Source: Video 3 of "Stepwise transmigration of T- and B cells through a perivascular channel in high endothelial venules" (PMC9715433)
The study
The authors use intravital confocal microscopy of the surgically exposed popliteal lymph node of anaesthetised mice to follow T and B cells from the blood across the wall of high endothelial venules (HEVs). This wall has endothelial cells and an outer sheath of fibroblastic reticular cells (FRCs), with a narrow perivascular channel between them.

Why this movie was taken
To examine the endothelial crossing step separately from the FRC step. GFP T cells (green) were injected intravenously into an actin-DsRed mouse; endothelial cells are called red in the caption but shown and labelled magenta. ER-TR7 antibody (blue), injected into the footpad, marks the FRC sheath. Panels are XY (top left), ZY (top right) and XZ (bottom left) views; white lines appear to mark the section positions. On-screen labels name lumen, parenchyma and numbered T cells (#1 in the first frame, #3 in the last). Stacks: 22 planes, 2 µm apart, every minute. Printed clock 32 to 114 min, possibly not continuous. Scale bar length not stated for this video (10 µm in the related figure).

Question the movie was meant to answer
Where do individual T cells cross the endothelium, and how do the sites used by different cells compare?

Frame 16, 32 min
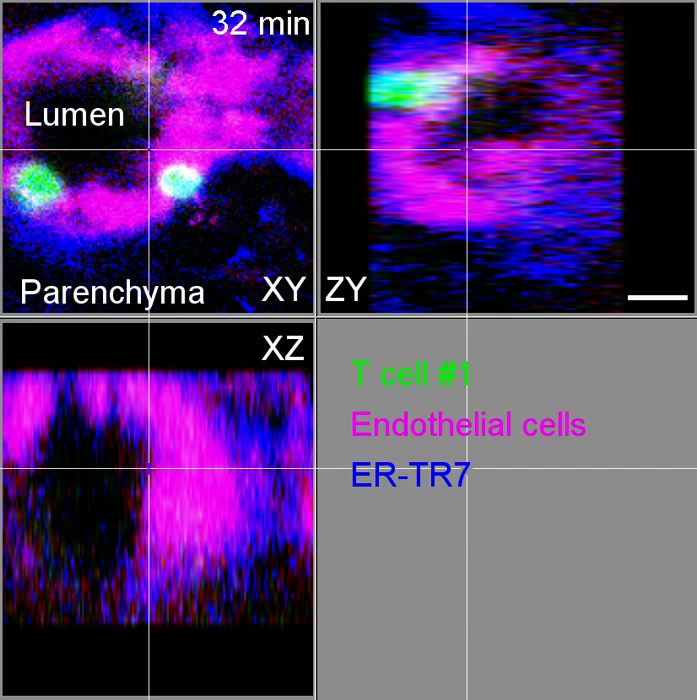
A high endothelial venule is the lymph node's entry gate for blood lymphocytes, and here its wall can be seen in section: plump, DsRed-bright endothelial cells enclose a dark lumen, with ER-TR7 marking the FRC sheath outside them, toward the parenchyma. From other work, naive T cells roll on this endothelium through L-selectin and its sugar ligands (PNAd). CCR7 signalling then activates LFA-1, so the cells arrest, crawl and squeeze through. Next they enter the narrow perivascular channel and must still pass the FRCs. Labelling both layers lets the endothelial step be judged separately, and following numbered cells asks whether each T cell picks its own crossing point or several share one.

At 32 min, three GFP T cells are already engaged with the wall. Two compact, rounded cells sit along its parenchymal-side stretch, about 24 µm apart: one fills the wall and still borders the lumen, and the other lies at the endothelium's outer edge, where its signal overlaps ER-TR7. The faint GFP by the opposite wall belongs to a third cell, bright in ZY, in the shallow wall that roofs the lumen. The section point falls on the luminal face of the endothelium, and the XZ view shows no clear T cell or open gap there. Which cell is #1 is not evident, and axial blur means one frame cannot settle whether any cell is mid-crossing.

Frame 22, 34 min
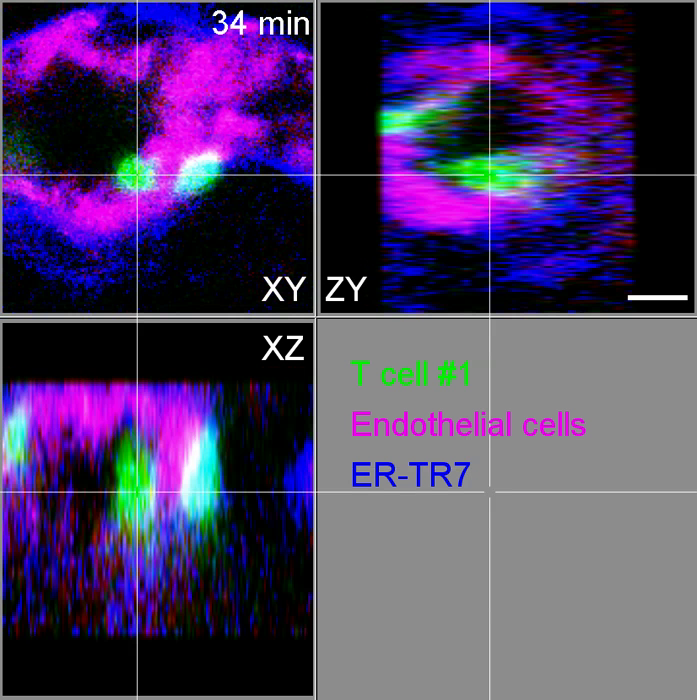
T cell #1 has now arrested on the endothelium and appears to be probing for a way in. GFP was absent from the sectioned luminal face at 32 min, but by 33 min a compact T cell sits there, its outer side overlapping the DsRed signal. Its sudden appearance fits capture from the blood, though fast crawling from a neighbouring stretch could look the same. By 34 min it has moved about 4 µm along the wall, even after allowing for tissue shift, into a recess on the luminal face. That fits LFA-1-dependent crawling. XZ still shows DsRed-bright endothelium between #1 and the outer T cell, so crossing is not yet evident.

The outer T cell stretches along the ER-TR7-rich edge and shifts along it rather than outward. It is probably beyond the endothelium and moving in the perivascular channel. The other lumen-bordering cell has left the XY plane, perhaps the GFP now shallower in XZ.

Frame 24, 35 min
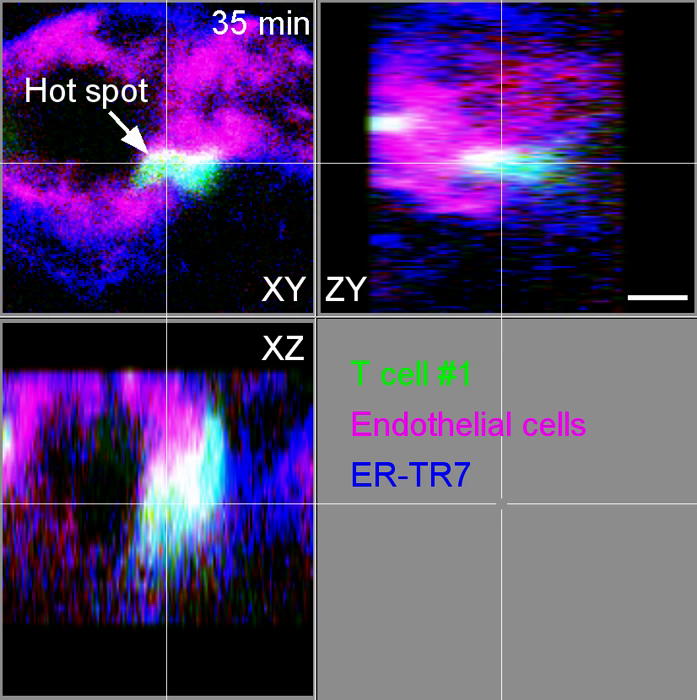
T cell #1 is now crossing the endothelium. Within one minute, it has gone from a compact cell beside the lumen to GFP stretching into the wall, overlapping DsRed and nearly meeting the outer T cell. XZ supports entry: the luminal recess has emptied, and a GFP-rich bridge fills the endothelial band that separated the two cells at 34 min. Such speed suggests an actin-driven squeeze through a narrow opening, with the endothelium probably staying closely fitted around the cell, which would limit leakage. Axial blur could exaggerate the overlap, and a route between endothelial cells cannot be told from one through a cell.

The authors mark this entry as a "hot spot", but one crossing cannot establish a shared site; later cells must enter here too. The outer T cell remains beside ER-TR7, so #1 is probably heading into the same part of the perivascular channel. Nothing yet shows #1 passing the FRC sheath.

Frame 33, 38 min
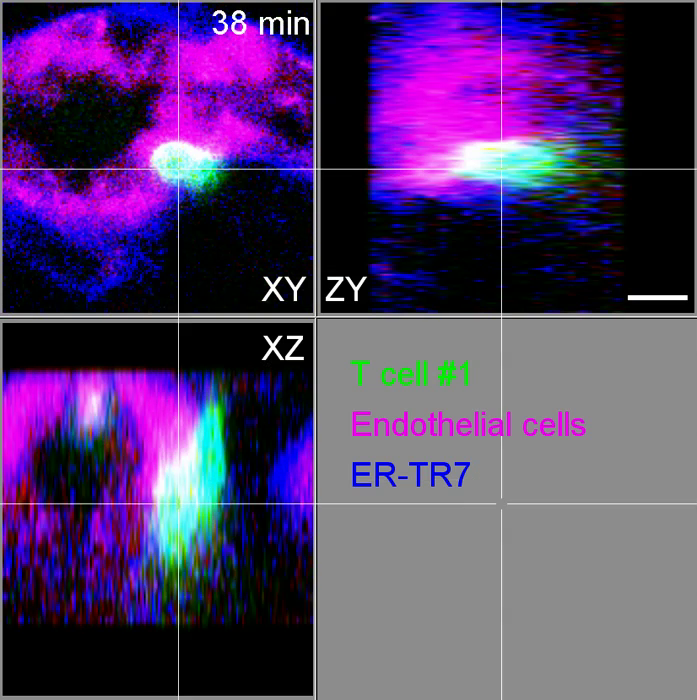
T cell #1 appears to have cleared the endothelium quickly, then paused just outside it. By 36 min the GFP that had bordered the lumen has drawn outward into a compact body, and DsRed-bright endothelium again lies between it and the blood, in XY and less evenly in XZ. The endothelium has probably closed behind the cell as its rear retracted, which would preserve the barrier. White overlap persists along the cell's inner side, so axial blur or a trailing part still within the wall cannot be excluded.

From 36 to 38 min, #1 and the outer T cell stay pressed together beside ER-TR7, their boundary unclear, with no outward move into the parenchyma. Entry thus took about a minute or two, while exit past the FRCs has not begun visibly. This fits holding in the perivascular channel, where the FRC sheath may be the slower step.

A separate GFP signal comes into view in the shallow wall roofing the lumen by 38 min. A T cell was already in that roof from 32 to 35 min, so this is probably the same cell crawling there, not a new arrival. No second cell has yet used #1's entry site.

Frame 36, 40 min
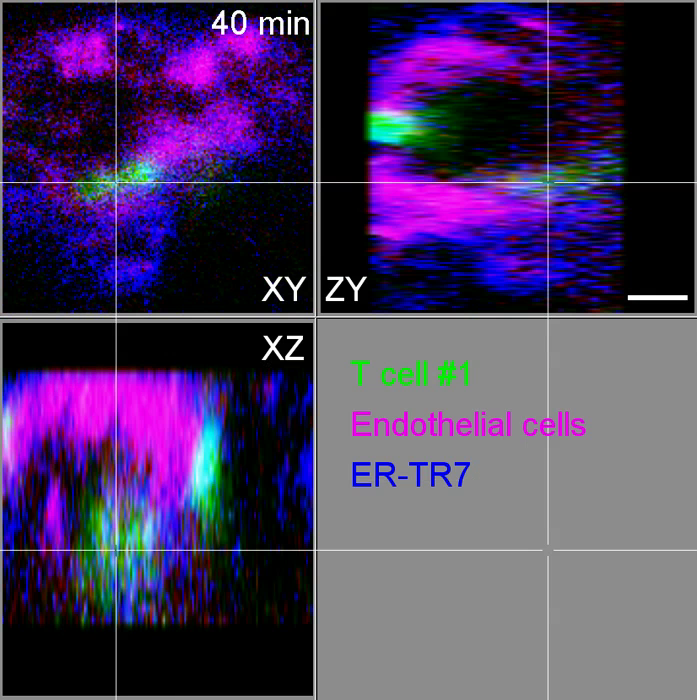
T cell #1 now appears to be crawling along the vessel wall rather than heading straight out into the parenchyma. Its GFP still touches the outer T cell at 39 min, but #1 reaches deeper beneath the endothelium. By 40 min the two are separate in XZ, with #1 deeper and farther around the vessel while the outer cell stays beside ER-TR7. The pause noted at 38 min was therefore brief. Retention by the FRC sheath would not stop movement: #1 probably crawls within the perivascular channel, perhaps searching for an exit.

The stretched GFP in XY fits crawling, but weak deep signal blurs the cell's outline and hides endothelium. At 40 min the GFP borders the dark lumen in ZY, so its place outside the endothelium is inferred; a return toward the lumen cannot be excluded.

The bright shallow GFP now in ZY is not a new arrival, because the section moved with #1. No second T cell has visibly used its entry site.

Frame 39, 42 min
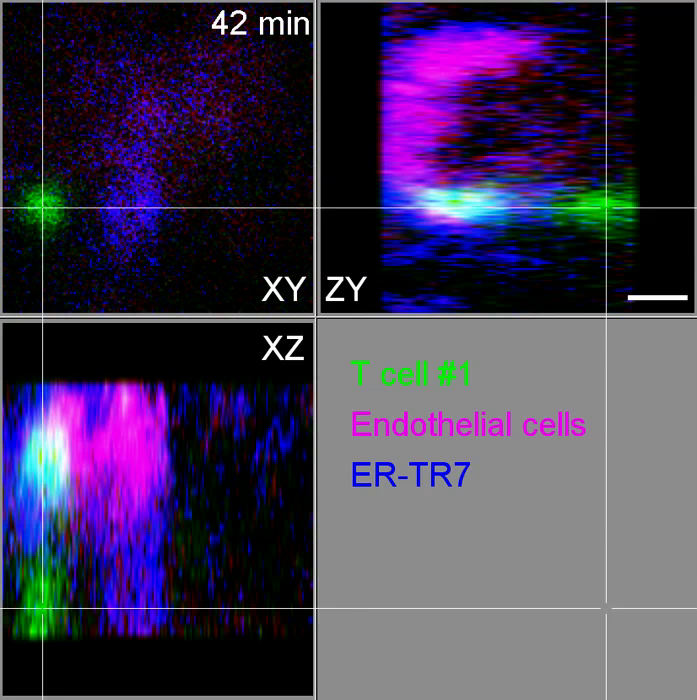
T cell #1 now appears to pass the FRC sheath and enter the parenchyma, completing the second step of its entry. At 41 min it has shortened into a compact, bright cell whose shallower end still overlaps ER-TR7 beside the endothelium, while its deeper end is largely free of that signal. By 42 min it is rounded, deeper and clear of the DsRed-bright wall. ER-TR7 is still detectable beside it at that depth, so the lost overlap is probably not just weak deep signal, although the cell now nears the bottom of the stack.

If so, #1 spent roughly five minutes beneath the endothelium after crossing it in one or two, and left more than 20 µm from its entry point. That supports the crawl inferred at 40 min as a search for a separate FRC exit, probably an existing gap, though no opening is resolved.

Another GFP cell, shallower, overlaps mainly DsRed with some ER-TR7 at 41 min and more ER-TR7 at 42 min, so it may be working outward through the wall. It lies roughly 20 µm from the marked hot spot, near where a cell bordered the lumen at 32 min. Entry may therefore not be confined to #1's site, though this cell's crossing was not followed.

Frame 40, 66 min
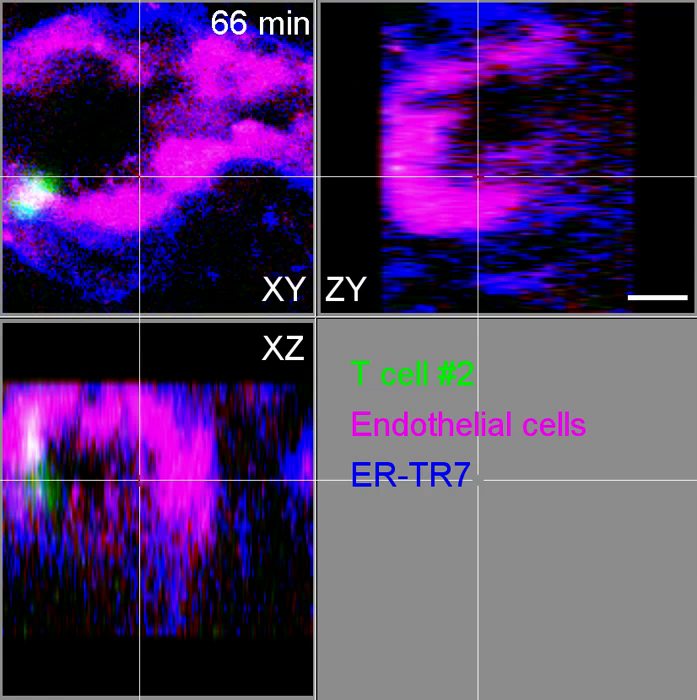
The movie has moved on to a second entry, T cell #2, and the venule wall appears intact before that entry begins. After a 24-minute jump, the section returns from the deep parenchyma to the luminal face, where thick, DsRed-bright endothelium separates the lumen from ER-TR7 in XY and ZY. No open hole is visible, so #1's passage left no lasting gap at this resolution. If cells share an entry site, it is more likely a local property of the endothelium, such as its adhesion molecules, chemokine display or junctions, than a hole left open.

No GFP lies at the section point, just as before #1 arrived. The only clear T cell sits farther along the wall, overlapping DsRed and ER-TR7 but with a GFP-rich edge facing the lumen. It may be partway through or pressed against the endothelium, and whether it is #2 is unclear. #1 is no longer visible, which fits migration away, though that was not shown. Site reuse remains untested.

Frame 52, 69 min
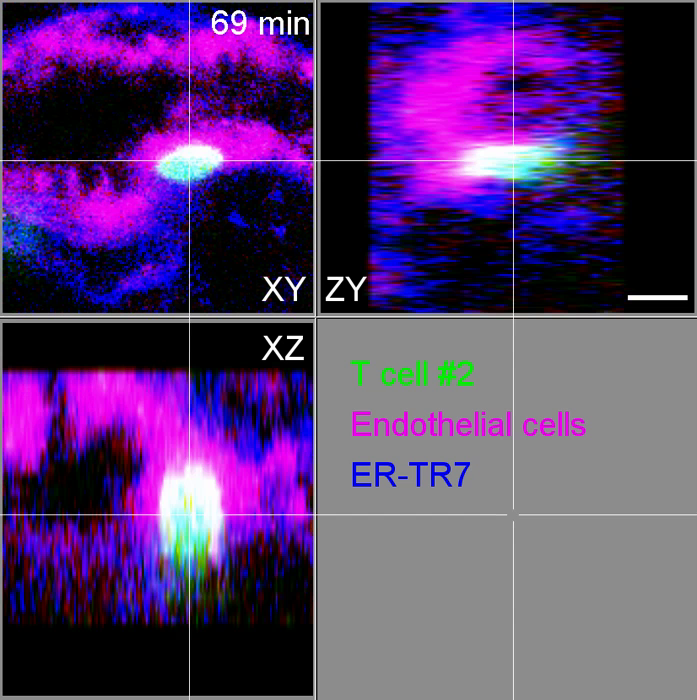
T cell #2 has arrested in the recess #1 used, entered the endothelial wall and now appears to lie mostly beneath it. The luminal face at the section point carried no GFP at 66 min. At 67 min a compact, rounded cell sits there, one side facing the lumen and the rest overlapping DsRed. By 68 min a bright cell spans the wall, its outer side overlapping ER-TR7. By 69 min it lies lengthwise along the wall's outer edge, with DsRed-bright endothelium between it and the blood in XY. As with #1, this fits a quick squeeze followed by turning into the perivascular channel, although overlap with DsRed means its rear may still be in the wall.

The authors mark this entry "hot spot" again, about 33 minutes after #1's. With the wall aligned, #2 arrested within 1 µm of #1 in the section plane, and their marked crossings are about 2 µm apart. Both distances are well below one T-cell width (about 8 µm), so this is strong support for reuse, although two cells could still coincide by chance.

The separate GFP cell, about 20 µm along the wall, is not #2, because both are present at 67 min. Its lumen-facing edge is lost by then, and its signal lies farther out by 69 min. It may be entering there, though the section also deepened.

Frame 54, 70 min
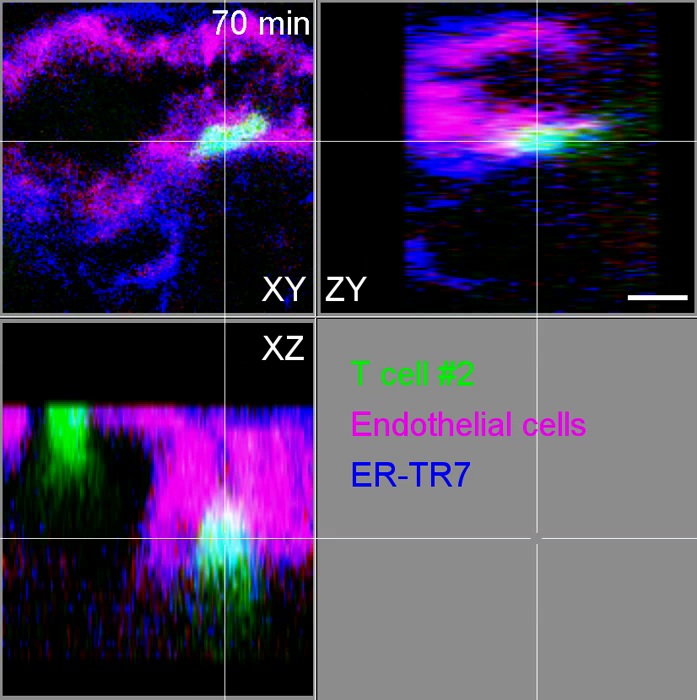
T cell #2 is now crawling along the venule wall and has largely withdrawn from the endothelium. At 69 min it was a compact oval with strong DsRed overlap. By 70 min it has stretched along the wall and moved about 7 µm beyond the surrounding tissue's shift. In XZ it now overlaps mainly ER-TR7, with DsRed overlap confined to its shallow cap. That fits rear retraction into the perivascular channel, as inferred for #1, though DsRed is dimmer in XY and may exaggerate the separation. One end still approaches the lumen side, so complete clearance is not proven.

#2 has turned along the wall rather than outward, with no sign yet of passing the FRCs. #1 also moved along the wall after entry, but the opposite way. The channel may therefore hold cells against the wall, probably because the FRC sheath leaves few exits, without imposing one direction of travel.

Another GFP cell appears in the shallow wall beside the lumen, largely free of DsRed. It may have just arrived or been revealed as the section moved with #2; it is not at #2's entry site.

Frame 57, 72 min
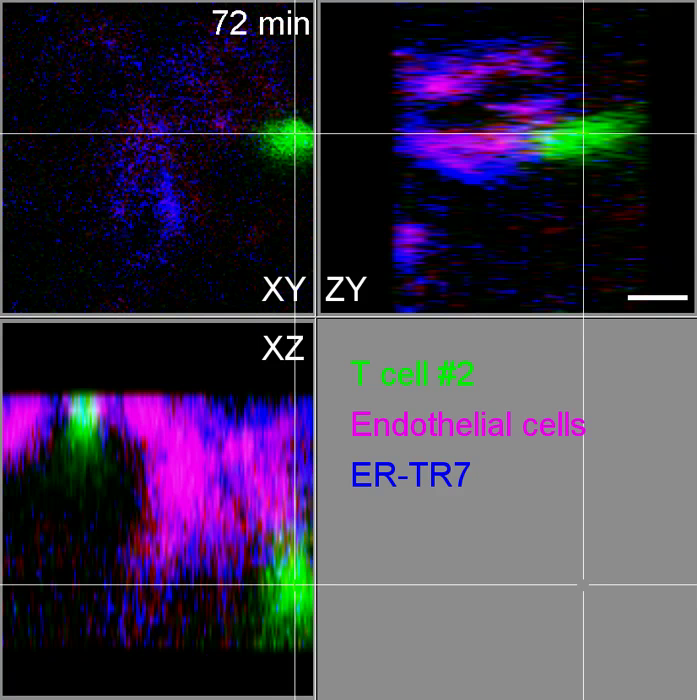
T cell #2 now appears to leave the venule wall, probably passing the FRC sheath into the parenchyma. At 71 min it has rounded up and moved deeper, with only its shallow end still overlapping ER-TR7 and DsRed. By 72 min it is deeper and farther along the vessel, and its body is almost free of both markers. It travelled roughly 15 µm in two minutes, while the sheath nearby barely shifted, so this is active crawling. Both markers are weak at this depth, however, and #2's shallow end still touches the wall, so it could still be crawling under the vessel within the channel.

If it has exited, #2 spent only about three minutes beneath the endothelium, slightly less than #1. Like #1, it left deeper than it entered, away from its entry point, which fits separate endothelial and FRC openings. The two cells did not share an exit: #2 went the other way along the vessel and ended about 40 µm from where #1 was last seen. A shared door into the wall thus did not lead to a shared door out.

The shallow GFP cell now overlaps both wall markers more, perhaps because it is entering, though the section moved.

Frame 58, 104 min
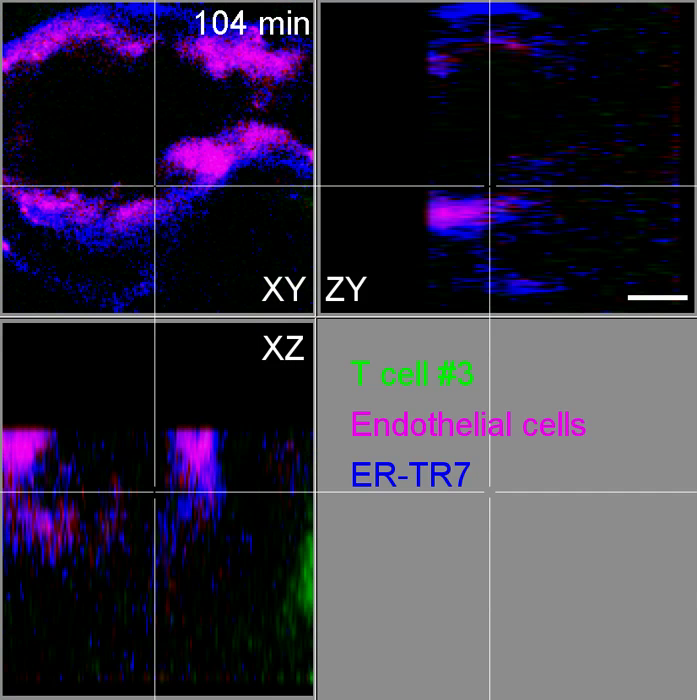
The movie has jumped to a third entry, and the endothelium is again free of T cells where #3 is expected. The section point has returned to the luminal face, with no GFP there. The dark space around it in XZ is the lumen: XY and ZY still show DsRed and ER-TR7 just outside it, so #2's passage left no obvious lasting hole.

The site now looks like a recess between two DsRed-bright endothelial masses, with thinner, dimmer DsRed between them and ER-TR7 continuing behind. That could be a junction between neighbouring cells, which would make a plausible permissive spot, but no junction marker is present and DsRed varies between cells and with depth.

#2 and the shallow wall GFP cell are no longer visible; where they went was not shown. The one clear GFP signal lies deep and well away from the site, so it is probably not #3 about to enter. Whether the site is used a third time remains untested.

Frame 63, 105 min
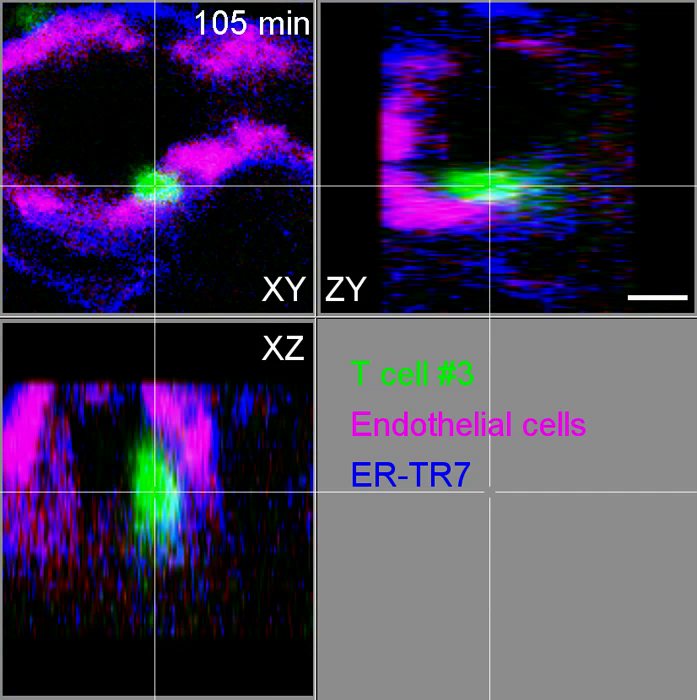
T cell #3 has arrested in the recess between the two endothelial masses and may already be starting to enter. The spot carried no GFP at 104 min, yet one minute later a compact, rounded cell fills it, consistent with capture from the blood or a fast crawl from nearby wall. Its inner side still borders the lumen, while its outer, deeper side overlaps DsRed and ER-TR7. That may be a leading edge pushing into the wall, but axial blur could produce the same overlap, so crossing is not yet shown.

The same two masses flank the section point as at 104 min. With the wall aligned, #3 has stopped about 2 µm in the section plane from where #1 and #2 stopped. Choice of site thus seems to begin before crossing: all three cells lodged in the same luminal recess. This strengthens the idea of a locally permissive spot, perhaps a junction. The recess could also simply shelter adhering cells from flow. A third use of the site depends on #3 actually passing through.

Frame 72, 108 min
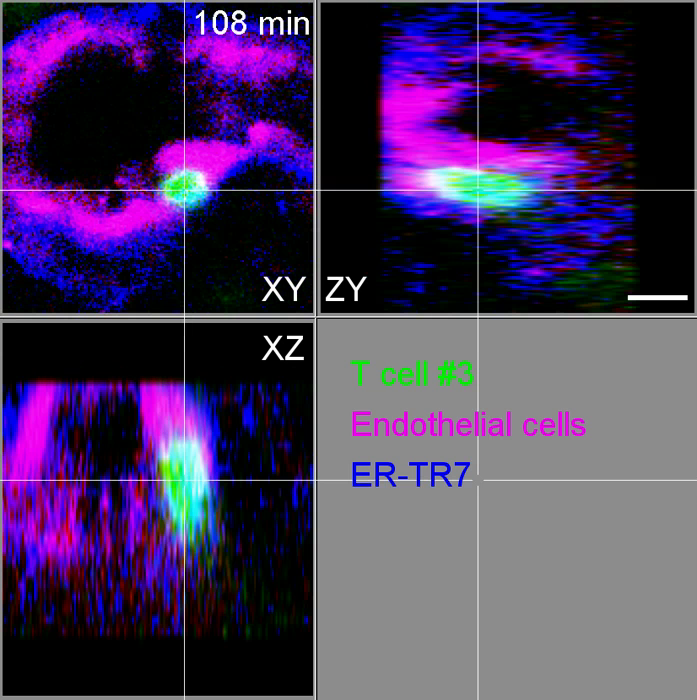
T cell #3 has now crossed the endothelium, apparently through the recess where it arrested, and sits between the endothelial cells and the FRC sheath. At 106 min it stretches obliquely between the two DsRed-bright masses, the likely moment of squeezing through. By 107 min the endothelium arches over it, and by 108 min it has rounded up with a thick DsRed band between it and the blood in XY and ZY. Overlap with ER-TR7 has spread over most of its body, which fits arrival in the perivascular channel, although its inner edge is less clearly covered in XZ.

Crossing took about two minutes, as for #1 and #2, and the wall again appears to close behind the cell. The authors mark this third entry "hot spot" too, and it lies about 3 µm from the first two once the wall is aligned, less than half a T-cell width. Three entries over about 70 minutes make chance less likely and favour a lasting permissive site, perhaps a junction. In other work, lymphocytes tend to follow each other through discrete HEV "exit ramps" (PMC8487881). #3 has shifted only slightly along the wall, with no FRC exit yet.

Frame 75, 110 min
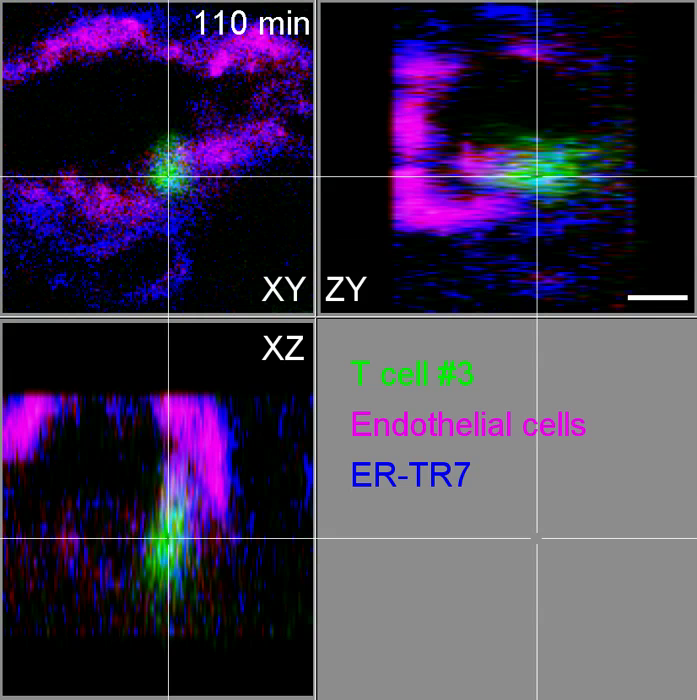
T cell #3 now appears to be crawling deeper along the venule wall within the perivascular channel, with no clear exit past the FRCs. At 109 min it is oval and slanted beneath the DsRed-bright endothelium, only slightly deeper than before. By 110 min it has moved several micrometres deeper, more than the stack's own shift seems to explain, and stretches lengthwise in XZ and ZY with a thin, shallow end trailing beside the endothelium. That shape fits actin-driven crawling toward the deeper side, the direction #1 and #2 also took.

ER-TR7 still overlaps part of the cell, which argues against entry into the parenchyma. Its inner side, however, now borders the dark lumen with little DsRed between, much as #1 did at 40 min. Weak deep signal could hide thin endothelium there, but a position within the wall, or a return toward the lumen, cannot be excluded. That makes #3's complete clearance, inferred at 108 min, less certain.

